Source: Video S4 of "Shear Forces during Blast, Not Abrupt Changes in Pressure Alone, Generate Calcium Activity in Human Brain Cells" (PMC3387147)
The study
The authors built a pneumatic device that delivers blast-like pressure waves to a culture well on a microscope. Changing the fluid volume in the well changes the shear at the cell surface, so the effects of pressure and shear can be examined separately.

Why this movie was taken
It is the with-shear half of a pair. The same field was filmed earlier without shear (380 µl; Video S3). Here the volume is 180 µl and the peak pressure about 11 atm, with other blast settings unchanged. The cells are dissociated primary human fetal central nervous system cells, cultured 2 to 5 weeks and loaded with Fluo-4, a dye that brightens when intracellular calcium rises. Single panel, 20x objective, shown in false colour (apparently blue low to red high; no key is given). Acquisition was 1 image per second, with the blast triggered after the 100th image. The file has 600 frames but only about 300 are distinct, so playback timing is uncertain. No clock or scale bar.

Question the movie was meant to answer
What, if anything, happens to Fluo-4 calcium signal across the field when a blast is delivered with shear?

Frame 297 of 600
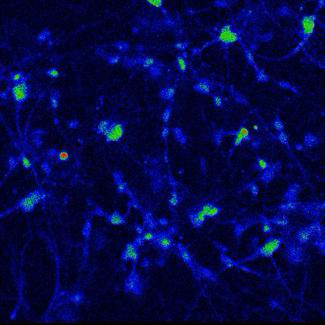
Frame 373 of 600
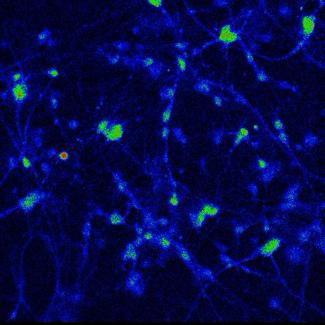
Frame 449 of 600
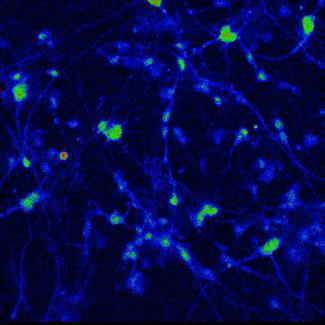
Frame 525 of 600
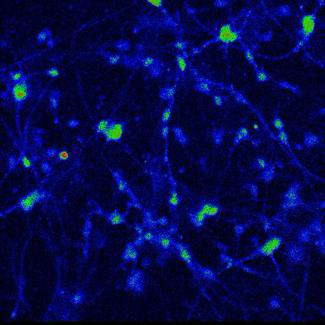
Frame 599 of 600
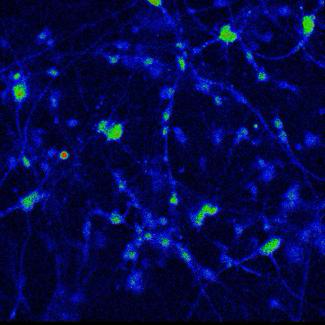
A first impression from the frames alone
A slow second calcium rise in a subset of cells, settling on a raised plateau. After most of the first load is cleared, these cells turn upward one by one between about frames 325 and 410 and stay raised to the end, while cells beside them stay flat. The upper-left soma, a late responder in the first wave, approaches a high level again in the late sheets (about 445 to 564). A fixed delay of over 200 frames after the blast and a stable cell selection suggest a regulated state rather than failed clearance. Store-operated entry, renewed ATP or transmitter release, or one cell class could explain it (inference).

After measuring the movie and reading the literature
A late second calcium rise after blast
About three and a half to five minutes after a blast with shear, 28 of 113 measured patches of one brain-cell culture rose in calcium a second time, to about a third of the first response, and stayed partly raised; the paper's own average curve already shows this bump without discussing it.

Cause and mechanism cannot be tested here: there is one shear well, one dye, no blockers and no cell staining. What can be tested is whether calcium signal rises a second time after the blast wave. It does, in part of the field.

I registered the movie, converted its colours to an ordinal scale and traced 113 regions. From frames 280-320 to 390-450, 28 rose clearly, 5 fell, and 60 were flat or falling. All 28 belong to the 77 regions that answered the first wave, and all 28 end above their own pre-blast level. Several lie on the same process, so they are about 20 separate structures. In the no-shear movie of the same field, identical windows give 1 of 113. Focus was stable. Raw colours confirm the strongest risers, but not several large cell bodies, where the result depends on the colour conversion.

Half-rise came 210-300 seconds after the blast, and the late level is about one third of the first peak. The delay is therefore not fixed. The upper-left soma does not return to a high level. Stable cell selection is untestable.

A weaker second calcium signal is my best reading, at about 60%. The step takes about 31 seconds after a long trough, which failed clearance does not explain. The main rival is relaxation of pumps onto a raised set point: 17 of 28 troughs had not reached baseline, and one region dips below baseline and returns.

In my first draft I leaned on slow travel along the curved process. Tested on six processes, the second step follows the first wave's direction in two, shows no travel in the chain, runs the opposite way in one, and is unclear in two. Across the 28 regions, order is weakly related to first arrival and not to distance. I keep no general claim of a travelling second wave.

The source paper already plots the average. Figure 3C dips near 300 seconds, rises by 400 and stays up. The text is silent about it and calls the elevation transient; the only per-cell plot ends at 300 seconds. Another shear example, Figure S2A, has a plateau but almost no second rise, so the feature may differ between wells.

The nearest known work, the group's follow-up PMC4861979, reports one or more waves and incomplete recovery in astrocytes. What is left is modest: which regions rise again, and when. Repeated shear blasts with cell identification would settle whether the selection is stable.

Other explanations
1. Relaxation from an undershoot onto a raised plateau (about 25%). For: 17 of 28 troughs already above baseline; 28 of 28 end raised; region 30 dips below its baseline near frame 225 and returns to it. Against: long flat troughs, then steps of about 31 s; the curved process later declines.
2. Focus, drift or shape change (about 5%). For: some bottom-centre cells move after the blast. Against: sharpness constant, S3 drifts more (2.2 versus 1.6 px) without it, round cell flat.
3. Colour-table artefact (about 3%). For: raw RGB is nearly flat for several large somata and slightly down for region 61, so those rest on the colour conversion. Against: strong in raw RGB and in blue alone for the dim processes. It does explain the apparent high late level of the upper-left soma.
4. Failed clearance alone (about 3%). Explains raised troughs, not the upward turn.
5. Spontaneous activity (about 4%). For: 4 of 113 regions changed before the blast. Against: none of those is a riser; 1 of 113 in S3; onsets fall within 90 s.

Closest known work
Nearest: PMC4861979 (passages opened), the same group's follow-up. Same: human CNS cultures, blast with shear, 'one or more propagating waves', calcium not fully recovered over 10 minutes in human astrocytes, larger plateau in astrocytes than neurons, purinergic. Differs: the passages read fit decay plus an offset and describe no late second rise after a trough; its figures were not viewable.
PMC5640625 (opened): mechanically stimulated astrocytes show persistent increases near the site and transient ones farther away, within one wave over minutes; no second rise after a trough in the passages read.
PMC5601250 (opened): ATP in human fetal astrocytes gives store release then a sustained entry phase; no several-minute gap in the passages read.
PMC8998891 (opened): delayed calcium deregulation under glutamate, severe and mitochondrial, unlike this modest plateau.
PMC13162088 (opened): astrocytes left at slightly raised baseline for several minutes.
PMC7928400: search result only.
What is left as new: which regions of this field take part and their onset times.

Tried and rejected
Slow second front retracing the first: supported in 2 of 6 processes only, one of the others opposite. Orderly field-wide second wave: p 0.09 and Mantel p 0.11; the pixel-level correlation of 0.22 is not counted because pixels are not independent. Upper-left return to high level: not found. Fixed delay: rejected. Stable cell selection: untestable with one shear blast. Prediction from pre-blast brightness or residual at 240 s: none (rho 0.12, 0.13). Links with first amplitude (rho 0.31) and later first peak (rho 0.39) are modest and uncorrected for multiple tests. Duplicate frames: not found. My earlier statement that there was almost no activity before the blast was too strong: 4 of 113 regions changed.

